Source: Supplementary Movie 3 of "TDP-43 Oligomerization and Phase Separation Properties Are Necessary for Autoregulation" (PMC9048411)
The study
The authors mix purified full-length TDP-43, an RNA-binding protein linked to ALS and frontotemporal dementia, with short RNAs in a test-tube system and study its phase separation, and relate this to how TDP-43 controls its own expression in human cells.

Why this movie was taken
It is the control-RNA condition. TDP-43 (4 µM) is mixed with A(CA)18 (4 µM), an RNA similar in length to CLIP34 and not expected to bind TDP-43 specifically, at 150 mM NaCl. There are no cells. It is a single greyscale panel, apparently brightfield as in the related figure, with no fluorescent marker. The printed clock runs from 0 to about 60 min over 89 frames (about 41 s apart on average). Scale bar 25 µm.

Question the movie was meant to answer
What structures, if any, does TDP-43 form with this RNA, and how do their number, size, shape and contacts with each other change over time?

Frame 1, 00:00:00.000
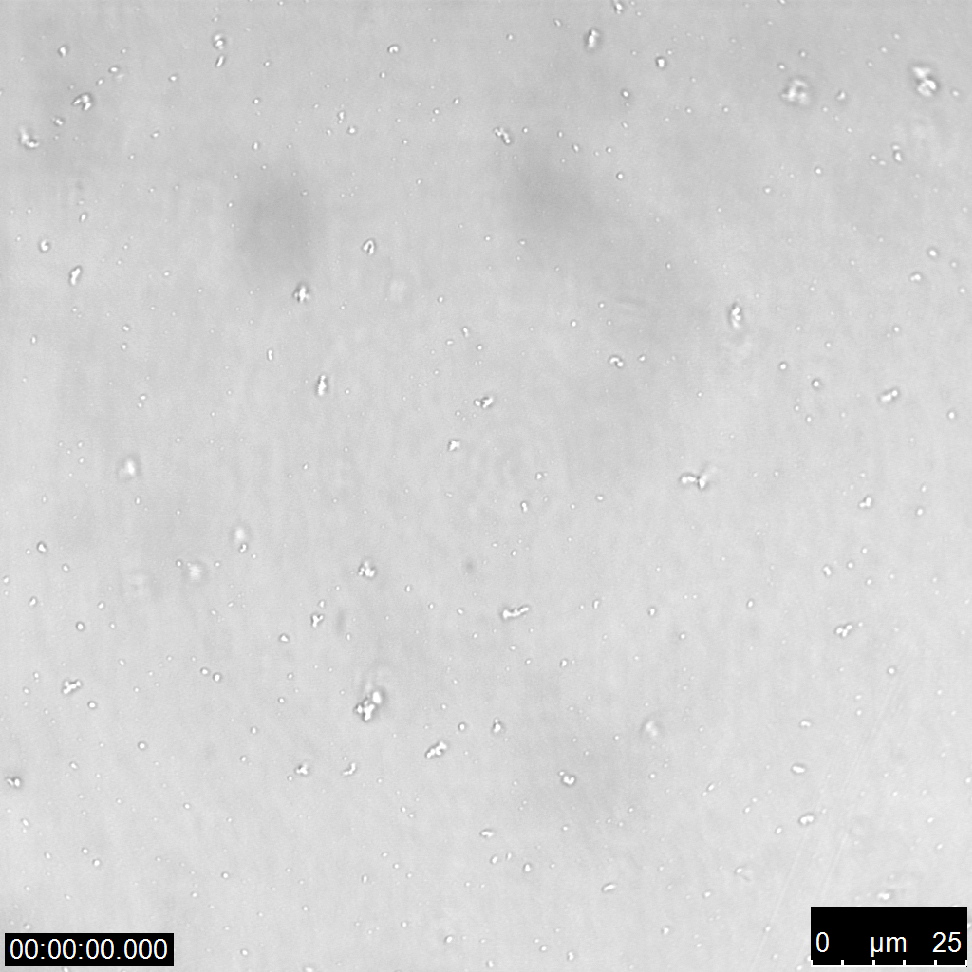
TDP-43 has already demixed from solution by clock zero, so assembly began before filming and its first moments are missed. The protein combines an N-terminal domain that self-associates, two RRM domains that prefer GU-rich RNA, and a disordered, low-complexity C-terminal region. In other work, weak contacts through the C-terminal region, aided by N-terminal oligomerisation, drive condensation, and RNA bound at the RRMs tunes it. CLIP34 derives from the TARDBP 3′UTR, where TDP-43 binds to limit its own expression. A(CA)18 lacks GU motifs, so at equimolar amounts it tests whether RNA of similar length and charge matters without specific binding.

The protein-rich phase, visible by its refractive index, is dispersed as many particles near or below 1 µm, plus scattered clusters a few micrometres across. These clusters are beaded chains, branched pieces and lumps rather than spheres, so particles have met and stuck without relaxing into one drop. That suggests a viscous or gel-like material, or arrested fusion, though one frame cannot separate these from slow, ongoing coalescence. Blurred clusters lie outside the focal plane and are probably still settling. Whether A(CA)18 enters the particles cannot be seen. The next question is whether contacts round up or accumulate into larger networks.

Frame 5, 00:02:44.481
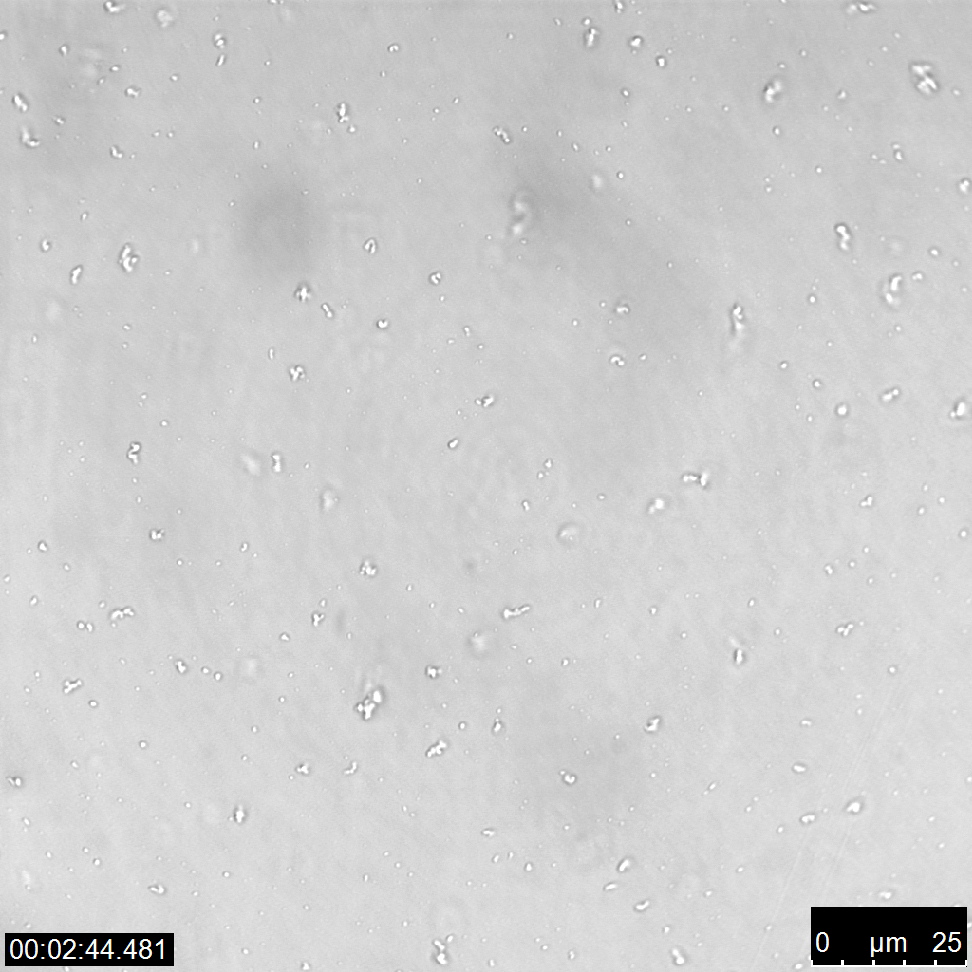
TDP-43 is now accumulating at the bottom of the chamber mainly because preassembled clusters arrive from the solution, which supports the earlier guess that the blurred ones were settling. Several clusters drift sideways while out of focus, sharpen within about one or two 41 s steps, then stay put, already beaded or branched on landing. One in-focus cluster still shifts about 5 µm and turns before holding, so adhesion can lag arrival. The rising number in focus is mostly delivery, not new nucleation. Capture by residents has also begun: by 1:22 a small resident has gained a beaded piece, a single particle has a larger one against it, and an elongated cluster has a blurred neighbour at its end, though true contact is uncertain.

Clusters settled on the surface barely relax. Branched pieces, short chains and a large lump keep their outlines for nearly three minutes, and even the tiniest particles hold position, so they are probably adhered to the glass. Micrometre-sized, low-viscosity drops in contact would normally round up in seconds, so TDP-43 here behaves as very viscous or gel-like, although surface pinning could also help preserve these shapes.

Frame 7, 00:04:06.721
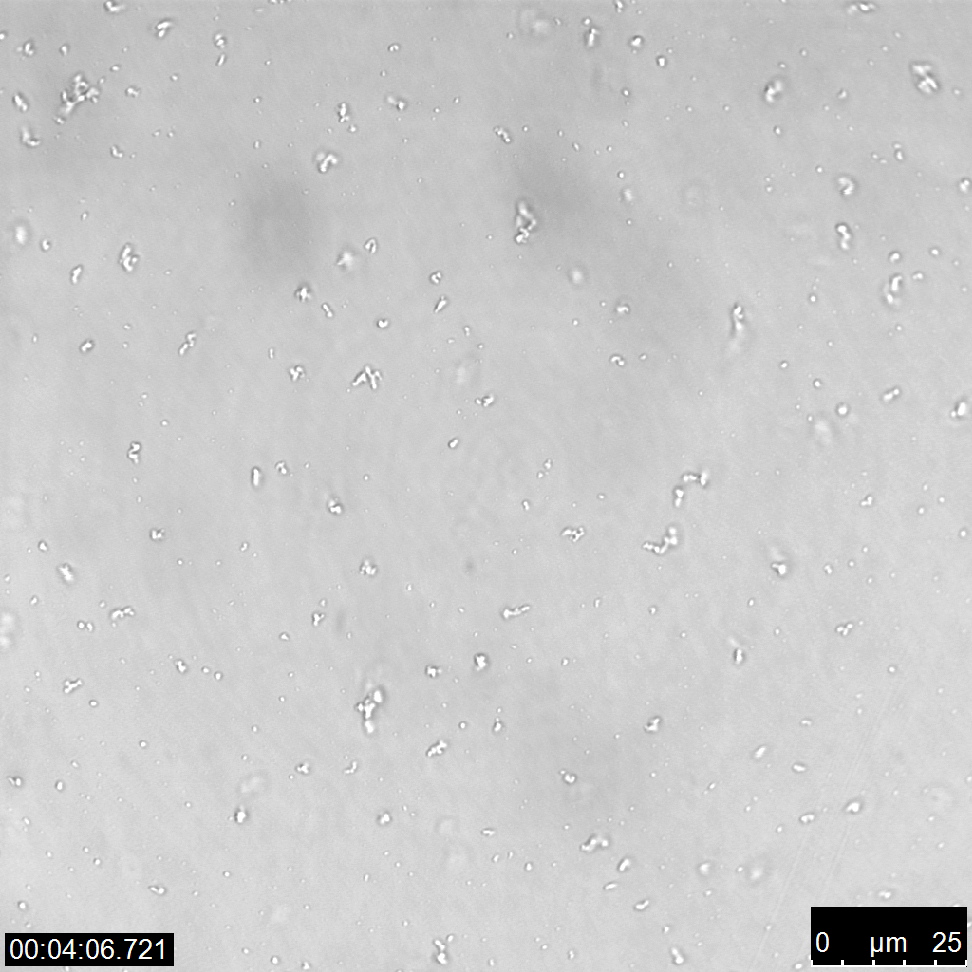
TDP-43 is still coarsening by delivery and sticking, not by drop fusion, and larger assemblies now arrive ready-made. A blurred mass that had been drifting down lands as a sprawling, many-branched cluster roughly 8 µm across, so particles joined extensively before reaching the glass. Few sharp particles appear without a plausible settling precursor, which keeps new nucleation a minor explanation.

Arrivals also keep building on resident material. The large lump gains a piece at one end in the latter half of the interval, and another cluster lands beside a branched resident, though a gap may separate them. The blurred end of the elongated cluster noted earlier has held its place, so it is probably attached and projecting upward.

Some clusters shift or turn by 1–3 µm after coming into near focus, so adhesion again lags landing. Crosses and bent chains stay unrounded, again pointing to gel-like or very viscous contacts.

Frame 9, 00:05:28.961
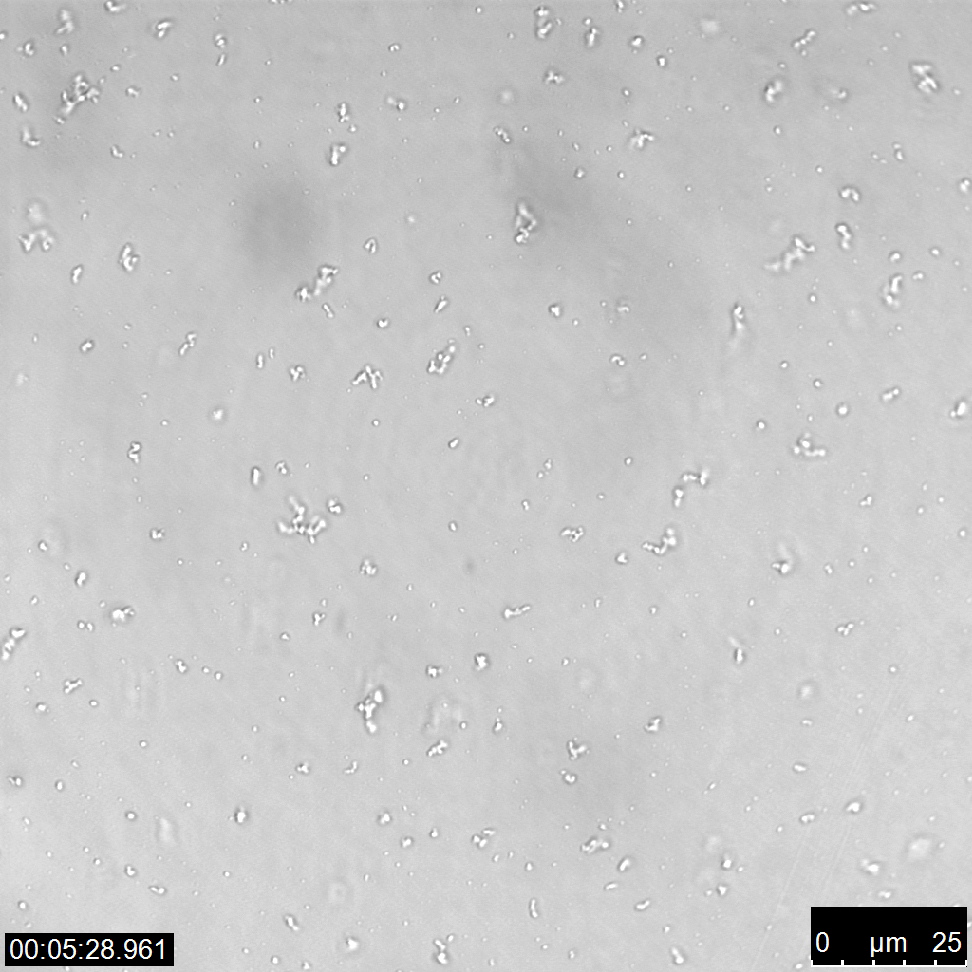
TDP-43 condensates are now growing by cluster-on-cluster attachment at the surface, as drifting pieces land against residents and stay there. A star-shaped cluster shifts about 4 µm, apparently reaching a small resident in the first half of the interval. The resulting elongated assembly keeps its beaded outline 41 s later. In the second half, a blurred piece hovering near a short chain disappears as a bright mass appears on the chain, so it probably landed there rather than the chain contracting into a drop. Another arrival settles just short of a resident pair, so proximity alone does not mean contact.

Larger preassembled clusters keep falling too. One about 7 µm across sharpens into several arms whose arrangement changes between views, more likely by tilting or settling flat than by flow. The sprawling cluster seen earlier has not visibly compacted. Intercluster contacts therefore hold without evident fusion, consistent with slowly relaxing, gel-like material, though glass adhesion may contribute.

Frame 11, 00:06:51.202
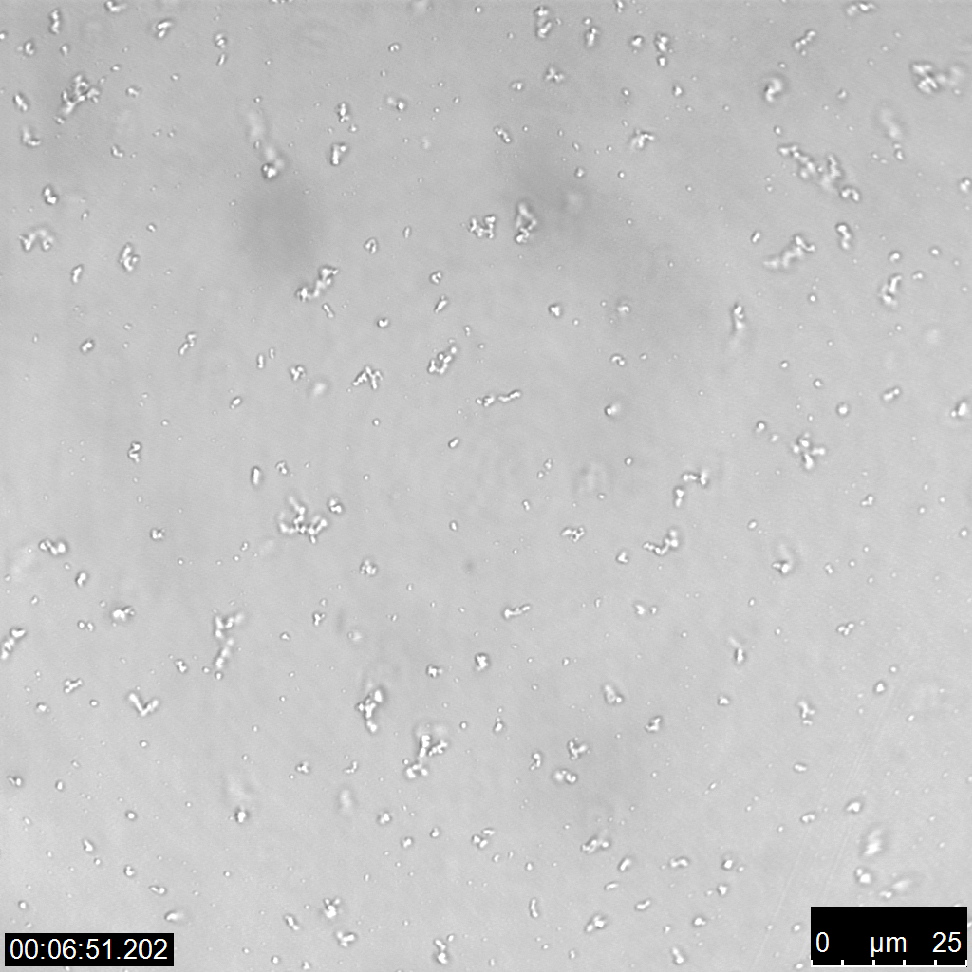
Settling now does more than add separate clusters: arriving TDP-43 assemblies join residents into longer, branched ones. The blurred mass hovering near the resident pair lands by mid-interval and then appears continuous with it, in an assembly about 8 µm across. Another sprawling cluster comes down beside a small resident and seems to link to it, giving a structure about 12 µm long. A short chain roughly doubles in length, and a bent resident gains an arm to become a cross.

Capture is not automatic. A blurred piece beside an arched resident settles about 4 µm away, and a branched arrival stops just short of a triangular one. This fits attachment by chance contact rather than long-range attraction.

The triangular cluster also keeps its open outline for the full 82 s. Surface tension should close such a gap if its material flowed readily, so the contacts are probably gel-like, with glass adhesion still a possible contributor.

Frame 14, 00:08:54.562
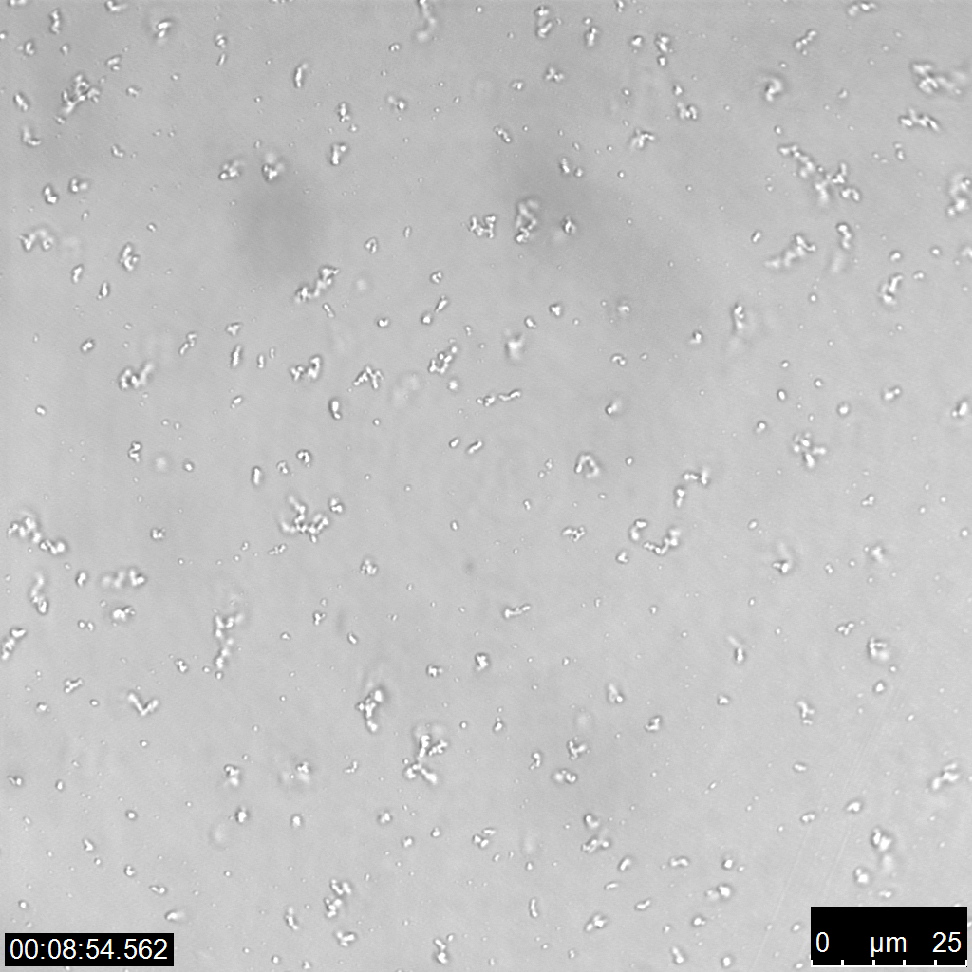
TDP-43 coarsening continues through capture of falling assemblies, with about two-thirds of the visible additions lying against or very close to residents, much as in the previous interval. Near one edge, a blurred mass drifts alongside a beaded resident, then lands against it within the last 41 s, leaving a chain about 9–10 µm long. Elsewhere a bent chain gains a curled neighbour, nearly or fully touching, that turns it into a U, and a compact resident doubles in width as a piece settles beside it. Other newcomers land alone, including an open arch that settles within the first 41 s and keeps its gap for the next 82 s.

A beaded row about 7 µm long lands with one end sharp and the other blurred, and holds that pose for 82 s. It is probably stuck at one end and tilted above the glass. The raised beads touch little or no glass yet do not round up, so pinning alone is a weaker explanation for arrested fusion. Solid-like or very slowly relaxing contacts fit better, although optical blur hides small changes.

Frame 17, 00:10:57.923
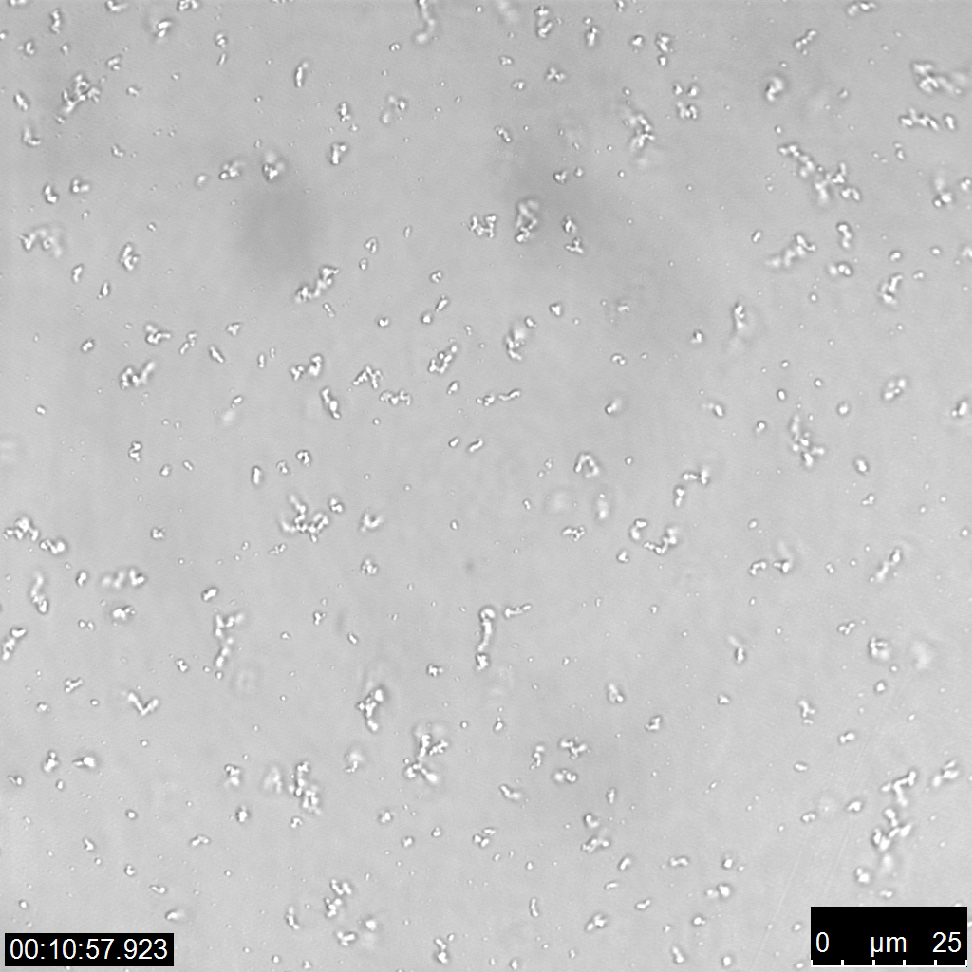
TDP-43 assemblies are now building up through successive captures at one site. In the most active area, a branched piece lands beside a compact resident within the first 41 s, shifts a few micrometres to meet it by the next view, and then a blurred mass above settles at its far side. The resulting structure spans roughly 15–18 µm, though the newest junction may still have a gap. Larger residents offer a wider target, so chance encounters probably favour their growth.

Elsewhere a compact resident gains an arm, becoming a chain about 9 µm long, while an arrival beside another resident keeps its gap for at least 41 s. Mobility after landing thus brings some pieces together, but others stick short.

The new junctions show no visible rounding. The triangular cluster, the U and the tilted row also keep their shapes, extending the evidence for arrested or very slow fusion. Blurred assemblies still hover, so settling continues to supply material at 11 min.

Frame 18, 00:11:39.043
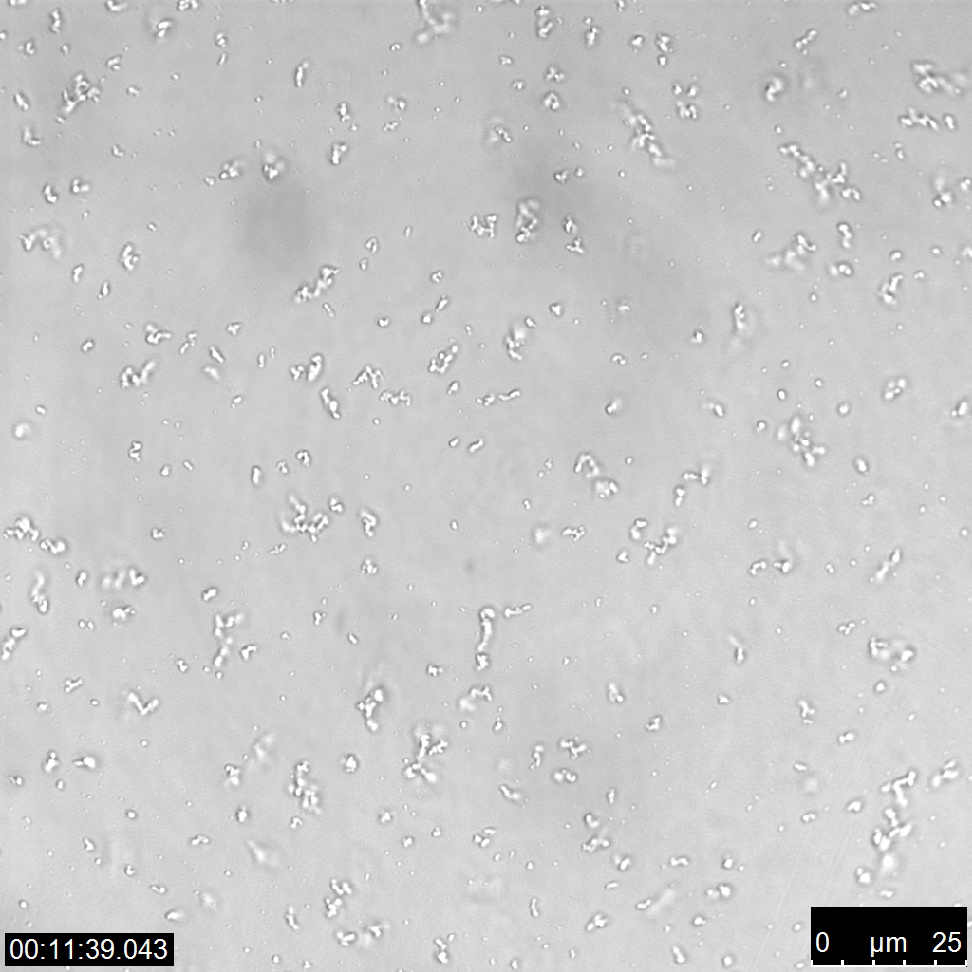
TDP-43 growth by capture continues, with several residents extended in a single 41 s step. The open arch gains a partner at one arm as a hovering piece drifts about 3 µm and comes down against it, and the U acquires a third branch. A blurred mass that hovered about 6 µm from a compact resident is gone, and that resident now has a broad extension, so the two have probably joined. Another branched resident now appears continuous with an arriving piece, in a row about 11 µm long. The far end is still blurred, so this piece may yet be in transit rather than attached.

Capture still fails at times: a mass beside a beaded resident is no longer there, and a similar blurred one lies several micrometres away, so it probably drifted past.

One forked resident turns upright while keeping its rough size, showing that some clusters are only weakly held by the glass. A half-raised cluster now looks compact; tipping is likelier than fusion, since neighbouring branched assemblies stay unrounded, though relaxation cannot be excluded.

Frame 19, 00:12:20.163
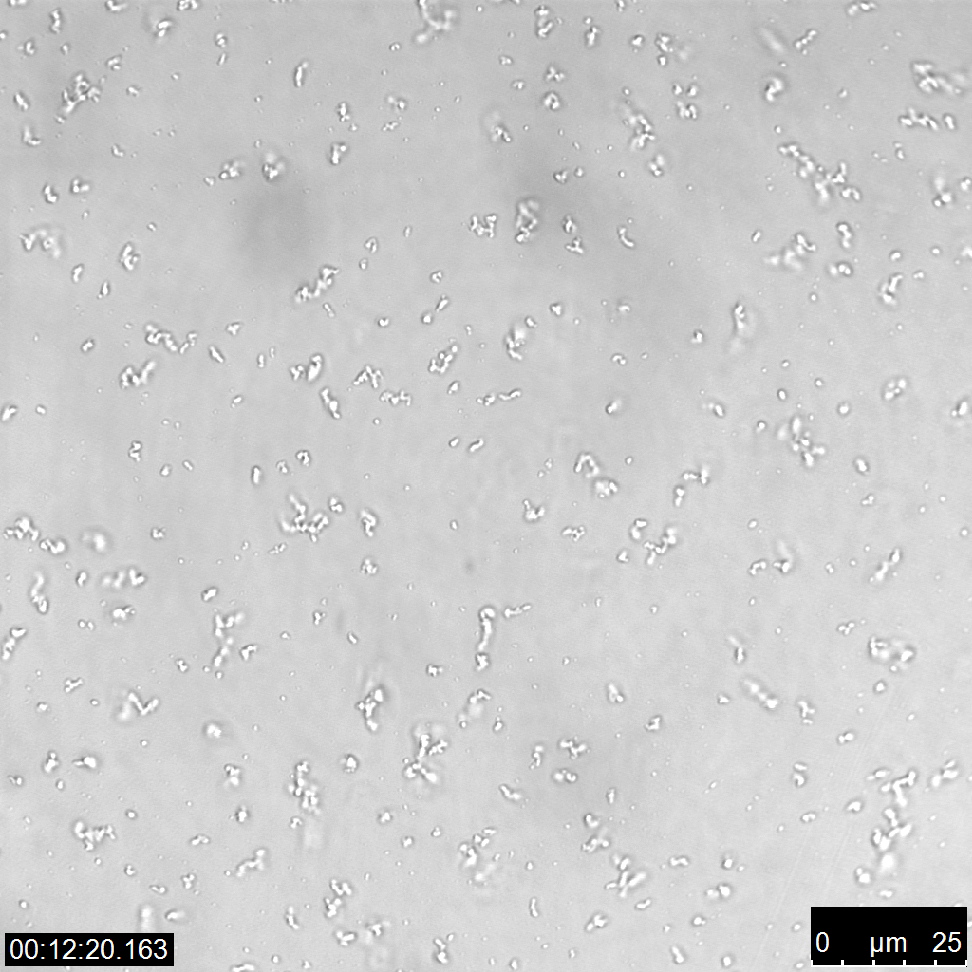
TDP-43 capture continues, and this step suggests what brings the pieces together. Many hovering assemblies have probably moved about 2–5 µm while landing, most with a shared sideways direction. Shared drift points to bulk flow in the chamber rather than attraction between condensates, and contact then depends on what lies in the path.

Several land on or beside residents. A blurred mass becomes a branched cluster where a small particle sat, an elongated one comes down crosswise against a compact resident, and two neighbouring chains now look joined into one about 8 µm long. Others arrive alone, including a beaded chain about 6 µm long that is still partly blurred. One newcomer beside the largest multi-branched structure may still have a gap.

The piece that seemed continuous with a branched resident a step ago now lies several micrometres away as a compact cluster. It probably drifted past while settling and was never firmly attached. The triangular cluster and the U keep their outlines, so fusion remains arrested or very slow.

